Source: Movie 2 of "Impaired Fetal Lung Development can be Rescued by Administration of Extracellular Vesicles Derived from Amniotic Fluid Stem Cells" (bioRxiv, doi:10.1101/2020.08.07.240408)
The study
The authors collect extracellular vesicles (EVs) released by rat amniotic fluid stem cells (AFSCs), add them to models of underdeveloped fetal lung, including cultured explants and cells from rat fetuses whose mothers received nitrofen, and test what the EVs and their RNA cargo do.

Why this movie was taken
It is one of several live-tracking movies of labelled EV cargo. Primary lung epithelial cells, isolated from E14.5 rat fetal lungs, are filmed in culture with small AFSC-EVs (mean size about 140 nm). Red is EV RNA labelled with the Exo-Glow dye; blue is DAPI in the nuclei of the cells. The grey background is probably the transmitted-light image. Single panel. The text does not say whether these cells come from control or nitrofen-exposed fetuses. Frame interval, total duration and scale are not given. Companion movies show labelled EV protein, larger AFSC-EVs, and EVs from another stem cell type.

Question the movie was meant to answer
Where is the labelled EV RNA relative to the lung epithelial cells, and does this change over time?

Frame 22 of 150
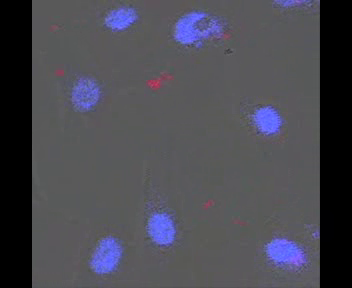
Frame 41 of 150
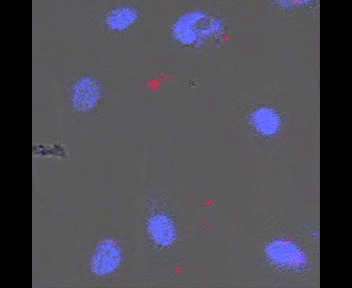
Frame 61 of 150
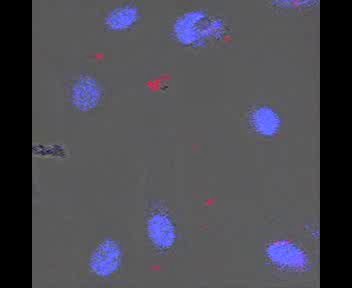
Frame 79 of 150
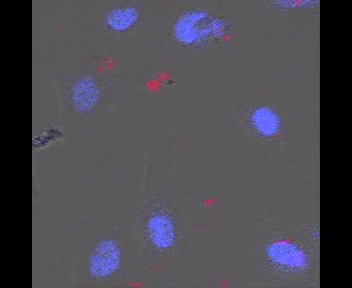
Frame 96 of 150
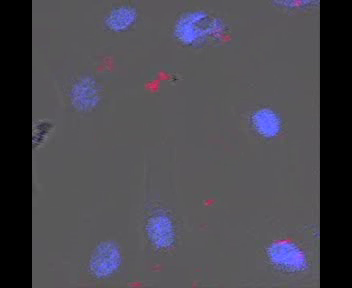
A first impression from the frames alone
Captured EV RNA tends to sit on the side of the nuclei that faces the incoming drift. Seen: mobile Exo-Glow clusters and both small dark particles travel mainly from the right-hand side of the field to the left. Lasting RNA signal lies on the right edge of the DAPI-poor nucleus, the lower-right edge of the lower-central nucleus and the lower-right margin of the right-hand nucleus. At the lower-right nucleus it lies on the upper rim and the right-hand side. No nucleus gains comparable signal on its left side. Inference: vesicles may be caught where they first meet each cell, so flow would set both which cells and which side of a cell load. Perinuclear endosomal sorting would instead be expected to follow each cell's own polarity. With so few cells, chance remains plausible, and the upper-rim arc fits only loosely.

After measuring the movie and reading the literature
Vesicle RNA landing side: drift effect not established
Labelled vesicle clumps drift leftwards past these fetal lung cells and one is seen sticking to the near side of a nucleus, but only 2 of 4 loaded nuclei carry signal squarely facing the drift, and a companion movie with a different drift shows none of 4, so drift does not reliably set the side.

Vesicles in a dish ride whatever currents exist before touching a cell. The first reader proposed that this leaves a trace: captured RNA on the side of each nucleus that meets the drift.

The tests that count most do not establish it. Six rim foci on four nuclei give p=0.14 against random placement; one angle per nucleus gives p=0.056. In Movie 5, where the drift points up and right, only 2 of 4 nuclei have signal in the upstream half and 0 of 4 within 45 degrees. Reversed flow, a membrane dye and depth cannot be tested here.

The drift itself is real: 18 tracks run left with R=0.85. The Methods mention no perfusion, so a passive current is inferred.

Some measurements favour the proposal. In Movie 2 all 4 loaded nuclei have signal in the drift-facing half, 2 of 4 squarely so, and foci within 40 pixels give p=0.005-0.04. At the DAPI-poor nucleus one cluster is followed from the right until it stops, frames 16-22. But the right and lower-central signals are faint, the latter lies below its nucleus, and the brightest patch on the lower-right nucleus sits on top and appears without visible approach. That nucleus's right-hand patch was there in frame 1. Three of seven whole nuclei gained no rim signal. As the reader said, no left side gained comparable signal.

Power is low. Four nuclei would detect a moderate bias 36% of the time and a strong one 74%. A result like Movie 5 would be rare under a strong bias (0.3%) and uncommon under a moderate one (6%). So a strong shared rule is unlikely, while a weak effect for small vesicles remains open; Movie 5 used larger vesicles with signal farther from nuclei.

Cell polarity fares no better: the DAPI halo agrees with the signal at 1 of 4 nuclei. The channel-offset test was uninformative, although the four nuclei share no significant common direction (p=0.24).

The source paper shows the experiment in Fig. 3A-B only, among the figures opened (1, 2 and 3), and gives location after fixation, not landing side. The nearest paper opened, PMC3798183, concerns upstream organelle polarity under flow.

My reading is scattered sticking of drifting clusters with a mostly chance lean in one field, about 0.6 likely. Many cells under flow in both directions would decide it.

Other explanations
1) Drift-facing capture: about 0.2. For: 4 of 4 in the upstream half, one seen arrival, looser limits significant. Against: strict test, arc on top, Movie 5 (different vesicle size, signal farther from nuclei, so not a strict reversal).
2) Cell polarity or perinuclear sorting: about 0.15. For: halo and signal agree at 1 of 4 nuclei (DAPI-poor, cosine 0.95), where an inner patch later thickens. Against: cosine -0.63, -0.92, -0.93 at the other three. Three of four opposite to the halo could itself be a rule, but n is too small and the DAPI halo is a weak cell-axis marker; there is no Golgi or membrane marker.
3) Channel offset: about 0.05. For: not excluded. Against: the four nuclei share no significant common direction (R=0.60, p=0.24) and signal lies above one and below another.

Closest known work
Nearest opened: PMC3798183 (passages). Same: a bias to the upstream side of the nucleus. Differs: Golgi and MTOC of endothelial cells under perfusion at 7.2 dyn/cm2 or more, no vesicles. PMC11472237 (passages): shear level changes EV uptake; amount, not side of cell. PMC6351679 (passages): bolus delivery raises nanoparticle-cell interaction in a dish; bulk measure, no side. PMC10281962 and PMC4362322: search results only. Left as new would be EVs loading the drift-facing side of cells; no such paper was found in ten searches, but the data here do not establish it.

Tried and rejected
Focus angles against random placement, three thresholds, with and without persistence, 10, 25 and 40 px limits (Movie 2 mixed: p=0.005-0.15; Movie 5 negative; Movie 6 p=0.07-0.58 without usable drift). One angle per nucleus with leave-one-out (p=0.04-0.15), power simulation, common-direction test (p=0.24), DAPI halo as axis, red-to-texture offset (uninformative). Movie 5 had too few rim foci for the strict limit, so 0-15, 25 and 40 px were used.

